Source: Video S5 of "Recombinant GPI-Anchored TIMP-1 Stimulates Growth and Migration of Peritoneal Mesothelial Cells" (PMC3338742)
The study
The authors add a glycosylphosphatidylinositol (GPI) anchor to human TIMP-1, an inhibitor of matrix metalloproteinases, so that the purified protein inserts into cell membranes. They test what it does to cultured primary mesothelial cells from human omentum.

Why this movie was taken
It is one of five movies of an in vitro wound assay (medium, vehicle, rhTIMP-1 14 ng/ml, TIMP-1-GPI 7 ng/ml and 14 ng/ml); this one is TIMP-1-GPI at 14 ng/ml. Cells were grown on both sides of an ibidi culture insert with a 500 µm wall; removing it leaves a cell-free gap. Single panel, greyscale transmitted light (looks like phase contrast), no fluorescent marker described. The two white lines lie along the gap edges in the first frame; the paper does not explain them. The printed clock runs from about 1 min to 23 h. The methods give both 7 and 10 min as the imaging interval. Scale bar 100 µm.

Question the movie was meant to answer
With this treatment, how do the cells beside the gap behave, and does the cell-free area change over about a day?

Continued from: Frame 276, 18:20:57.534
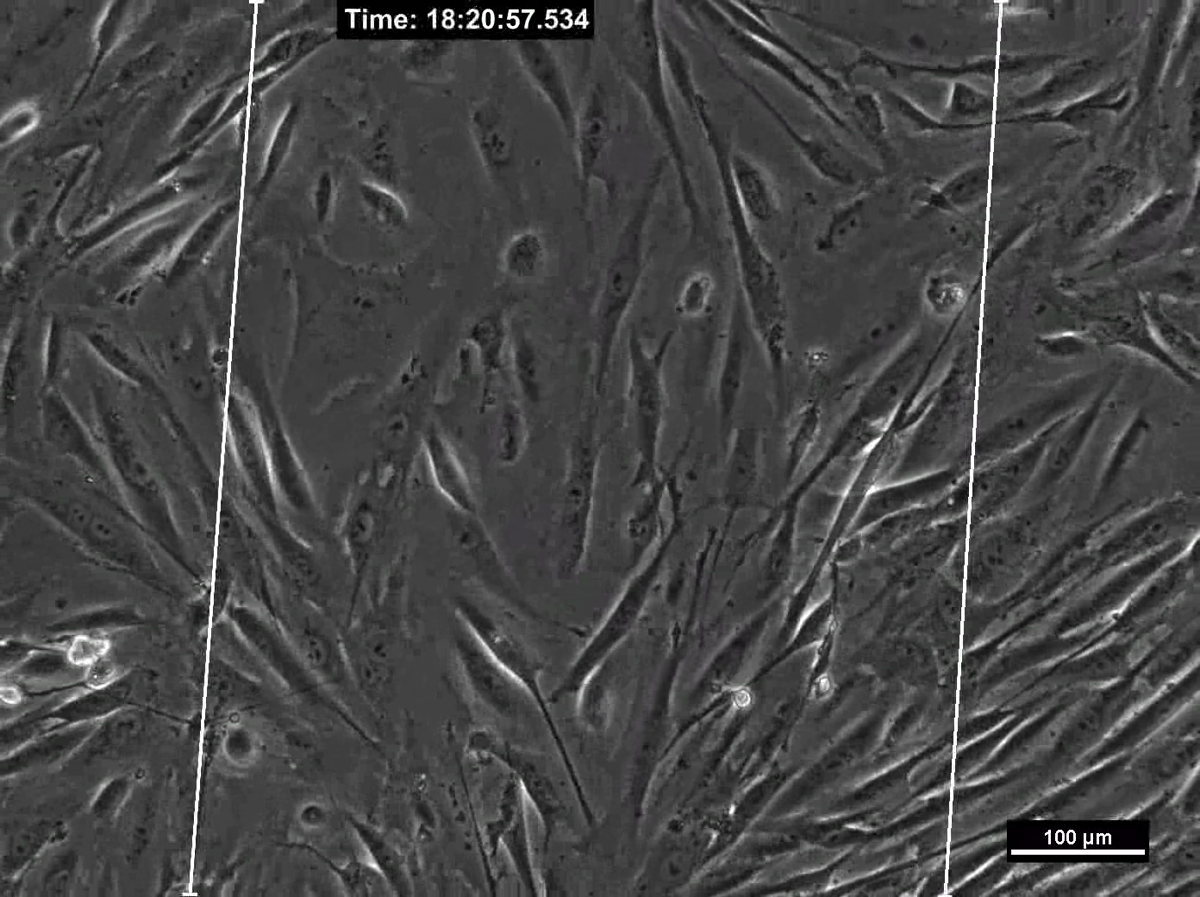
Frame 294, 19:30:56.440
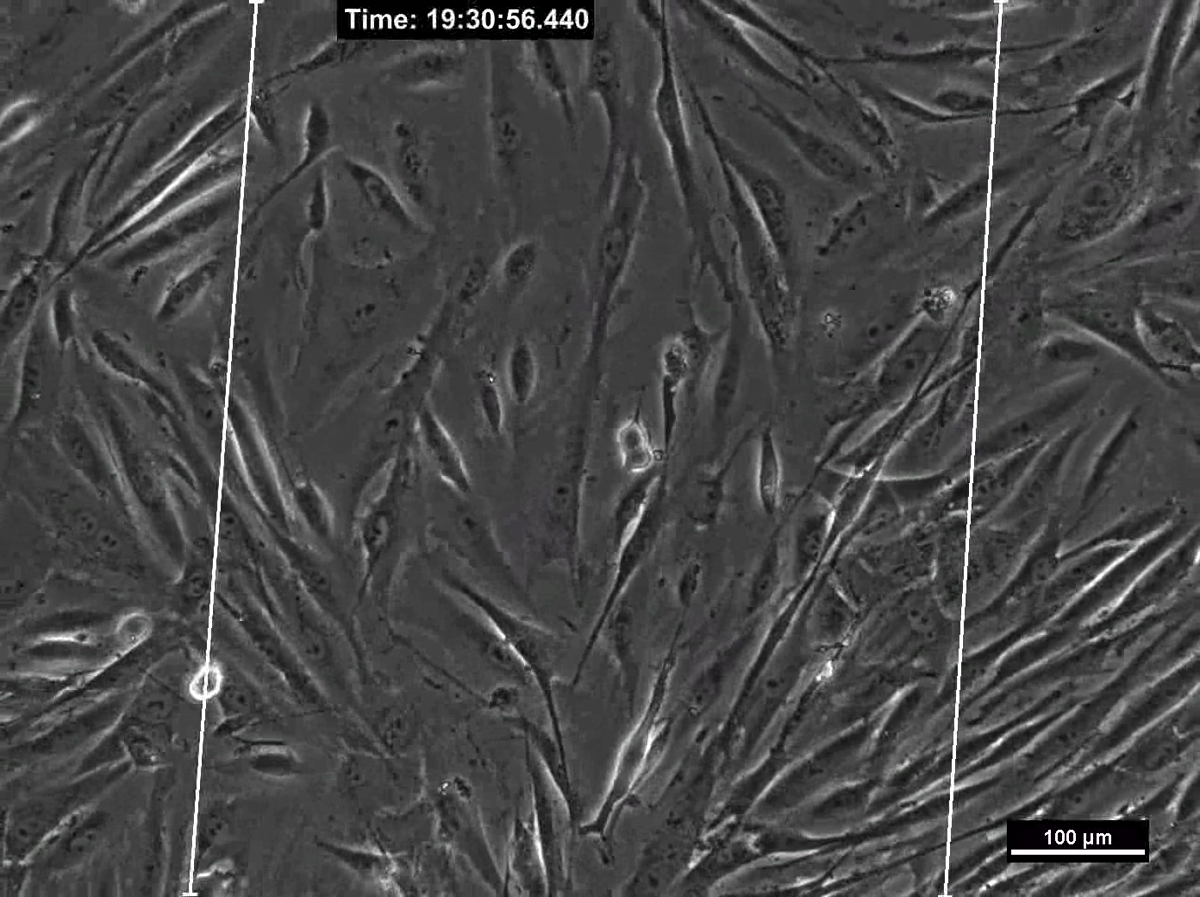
A mesothelial cell divides inside the gap, about 300 µm past the left wall, so proliferation there now adds cells directly to the open area. It has become a bright oval by 18:30 and a sphere by 18:50, then pinches into two lobes by 19:00. By 19:30 both lobes are dimmer, and the upper one has tapered, fitting early readhesion, though they still touch. Cytokinesis under TIMP-1-GPI is thus seen a second time.

Nearby, a compact cell extends a long process down the gap by 19:20, and the former disc-shaped cell is now a spindle, so polarity keeps returning. The pocket left of centre remains sparse.

Along the right front, one small sphere slides about 50 µm back along its strand and vanishes by 19:20, so it was probably a retraction bulb rather than a dying fragment. Behind the left margin, a bright pair disappears as a rounded cell appears on the wall line by 18:50, about 70 µm away: possibly a loosely attached cell drifting, or a different one.

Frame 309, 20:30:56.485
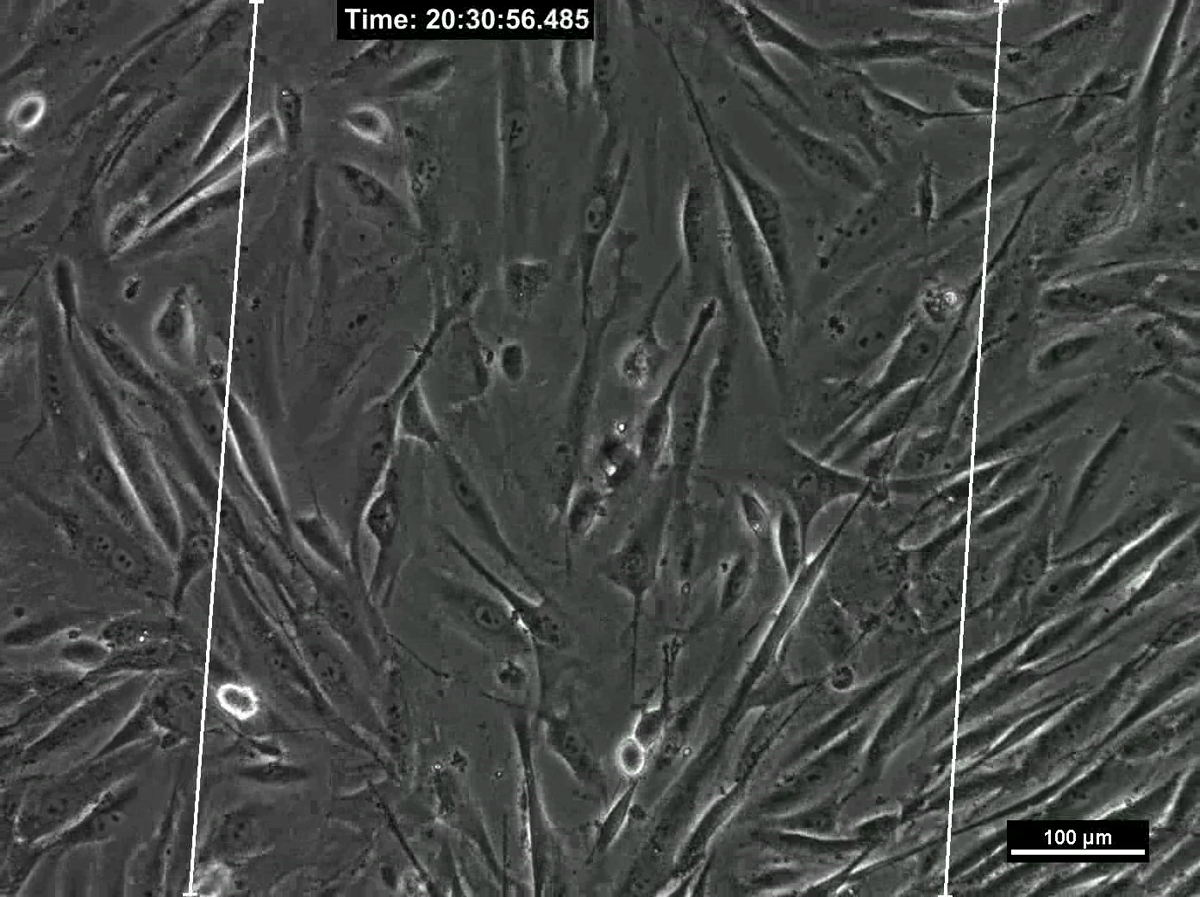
Another mesothelial cell divides inside the gap, low down and about 315 µm past the left wall, so proliferation is now a recurring source of cells there. A stretched spindle gathers into a bright oval by 19:40 and a sphere by 20:00, leaving a beaded strand, probably retraction fibres that keep it tethered. It forms two lobes by 20:10. At 20:30 the upper lobe is flatter and a forked process extends beyond it, suggesting readhesion along the old strand. This is the third likely cytokinesis seen with TIMP-1-GPI.

The earlier pair flattens by about 20:10, but crowding makes the daughters hard to follow. Beside them, a cell withdraws its long process between 19:50 and 20:00.

Near the top left, a tailed cell rounds into a bright oval by 20:10; division or turning could follow. The rounded cell on the left wall drifts about 25 µm inward without spreading, fitting weak attachment. The pocket left of centre stays sparse, although faint nuclei suggest that very flat cells cover part of it.

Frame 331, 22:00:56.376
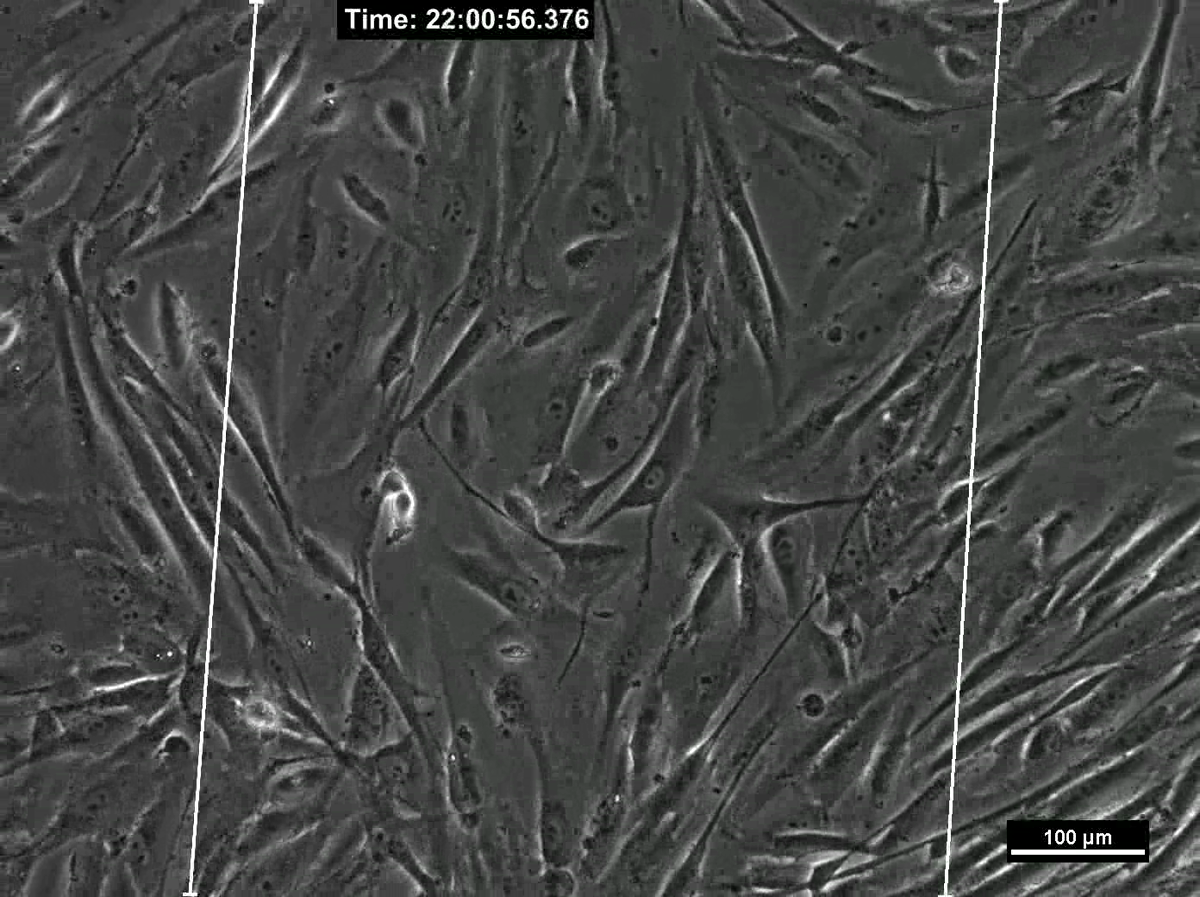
A fourth mesothelial cell in this movie may divide, this time beside the sparse pocket left of centre, about 130 µm past the left wall. A stretched spindle there gathers into a bright oval by 20:50 and a sphere at 21:00-21:20, with a curved strand still running below it. It shrinks at 21:30, is irregular by 21:40 and looks like two unequal lobes by 22:00. Two equal spheres never appear, so this is less clear than the earlier divisions; blebbing while the cell respreads could look similar. The earlier pair low in the gap has mostly flattened by 21:10, supporting completed cytokinesis.

Two other rounded cells behave differently. The one near the top left flattens without visibly dividing, so it was probably turning. The one by the left wall elongates from about 21:30 and has largely flattened by 22:00, so its weak attachment was temporary.

In mid-gap, a tailed cell moves about 55 µm up the gap and becomes multipolar, while a neighbour advances about 45 µm, trailing a long tail. TIMP-1-GPI leaves adhesion turnover active, yet movement remains mostly local and the pocket thinly covered.

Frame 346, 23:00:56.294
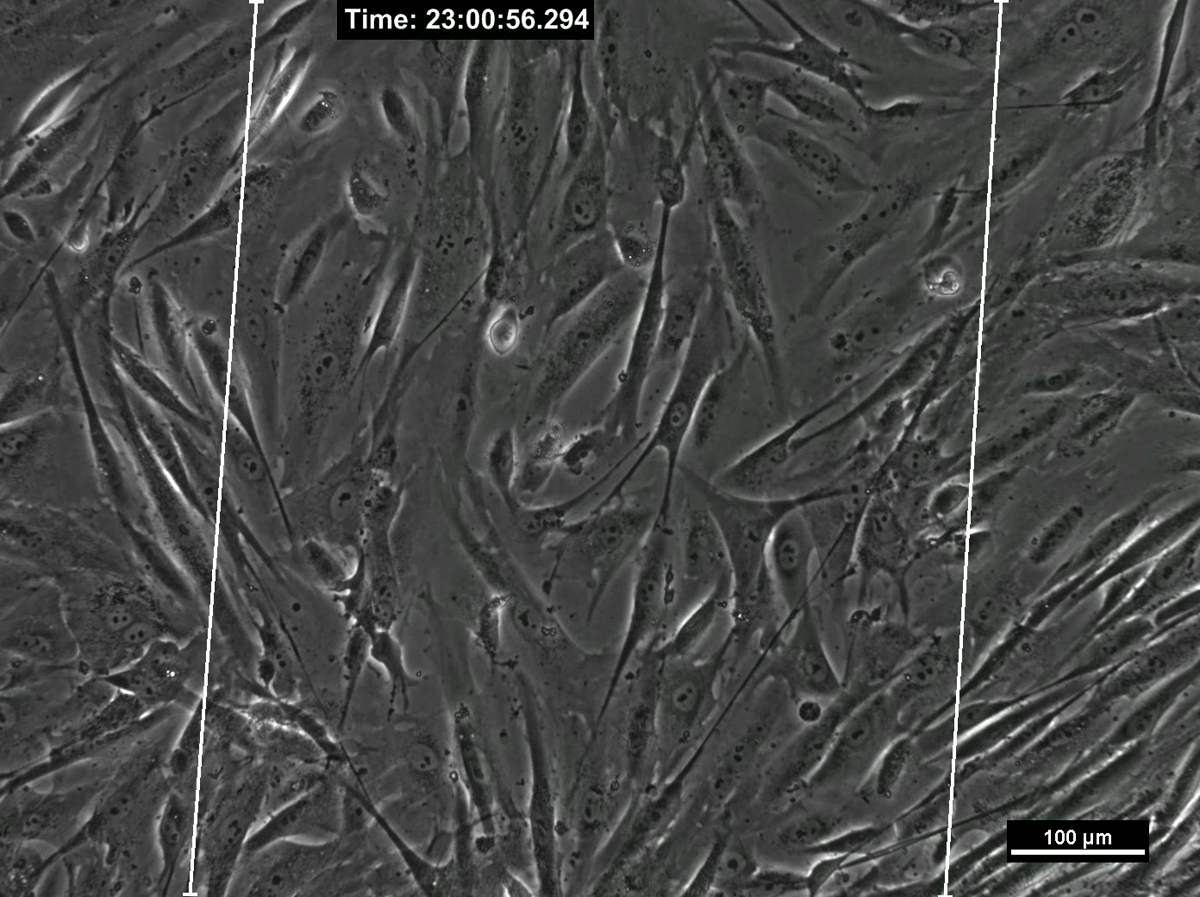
The mesothelial cell beside the sparse pocket may be completing a division: its two unequal lobes lose their brightness by 22:20 and flatten into what look like two elongated cells by 23:00, presumably as new adhesions form, though the parts are too crowded to be sure. Just below, a long spindle recoils by 22:10, leaving a bulb-tipped process, then curls and becomes dark and branched, suggesting that tension outlasted its adhesions. Another cell withdraws a long process between 22:30 and 22:40, while one travels about 65 µm down along its own tail and respreads among neighbours. A bright oval cell appears near the pocket by 23:00, probably from a spindle; mitosis and turning remain possible.

By 23 hours, migration and division have replaced the continuous bare strip with a loose, uneven layer of mostly spindle-shaped cells, some overlapping, with thinly covered patches left of centre; less than about a tenth of the strip still shows no cell structure. Thus TIMP-1-GPI at 14 ng/ml does not prevent motility, cytokinesis or substantial gap filling here, but no orderly cobblestone sheet has re-formed. Whether it slows or speeds closure cannot be told from this field alone.

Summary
Mesothelial cells freed from the insert wall fill the open strip mostly as individual, spindle-shaped migrants. Actin assembly probably drives their protrusion, adhesion supplies traction, and contraction and rear release bring the body forward. By 1 h the crowded right margin extends lamellae while the former walls are about 560 µm apart, and by 2:20 bodies follow. One leader breaks free by 5:40, crosses alone and stalls by 8:40-10:00 near the opposite front. The looser left margin lags, then its leaders move fastest from about 8:40 to 11:30, while both margins keep adding cover. Opposing cells meet low in the gap around 11:40; one re-polarises and the other drops back. Cells then turn along the gap and slide past one another, leaving pockets, and cover grows slowly from about 13 to 17 h. From about 15 h division adds cells: one in the right sheet (15:30), two in the gap (about 19:00 and 20:10) and a less certain one there (22:00). By 23 h a loose, uneven layer of spindle cells, partly overlapping, covers most of the strip, but no cobblestone sheet has re-formed.

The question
Beside the gap, cells protrude, migrate, release their rears and sometimes divide, and the cell-free area shrinks greatly over the day: about 60% of the strip shows no cells at 5:50, 30% at 11:30, 17% at 18:20 and 6% at 23:00. Very flat cells make the last part hard to judge. The companion movies, one field each, start alike: at 5:50 the other wide gaps are 61-66% bare. Later they differ. At 23:00 about 50% is bare in medium, 43% in vehicle and 25% with rhTIMP-1, whose gap was only about 300 µm, but 10% with TIMP-1-GPI at 7 ng/ml. Cells in the three controls turn rounded or star-shaped with spaces between them, while TIMP-1-GPI cells stay spread and close together. So here TIMP-1-GPI goes with closure that continues, rather than with a faster start. One field per condition and unequal gaps make this a strong hint, not proof; replicates are needed, and MMP activity is not visible.

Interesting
First, the isolated bipolar cell in the gap stays nearly stationary for about 9 h, while edge cells move. It first shifts after a left marginal cell reaches it at about 9:10-9:20, and from 10:10 the two overlap and cannot be told apart. Neighbours may supply polarity cues or simply pull on it. The early immobility and the timing are clear, the cause unknown. Seeding isolated cells near and far from a front would test it.

Second, the divisions recognised all begin after about 14:50, most of them inside the gap; the earlier rounded cells followed closely respread or stay round without clear division. Open space may release cells from density-dependent arrest, or insert removal and fresh medium may restart the cycle. I am fairly sure of three divisions and less of the fourth, too few for timing or location. FUCCI or EdU labelling, with and without a gap, would separate these ideas.

Third, the crowded right-hand cells become a parallel, slanted array, evident at 18:20 and 23:00. Contact alignment of elongated, partly mesenchymal cells is likely; its dependence on TIMP-1-GPI is unknown. Orientation maps across all five treatments, with E-cadherin and vimentin staining, would test both.

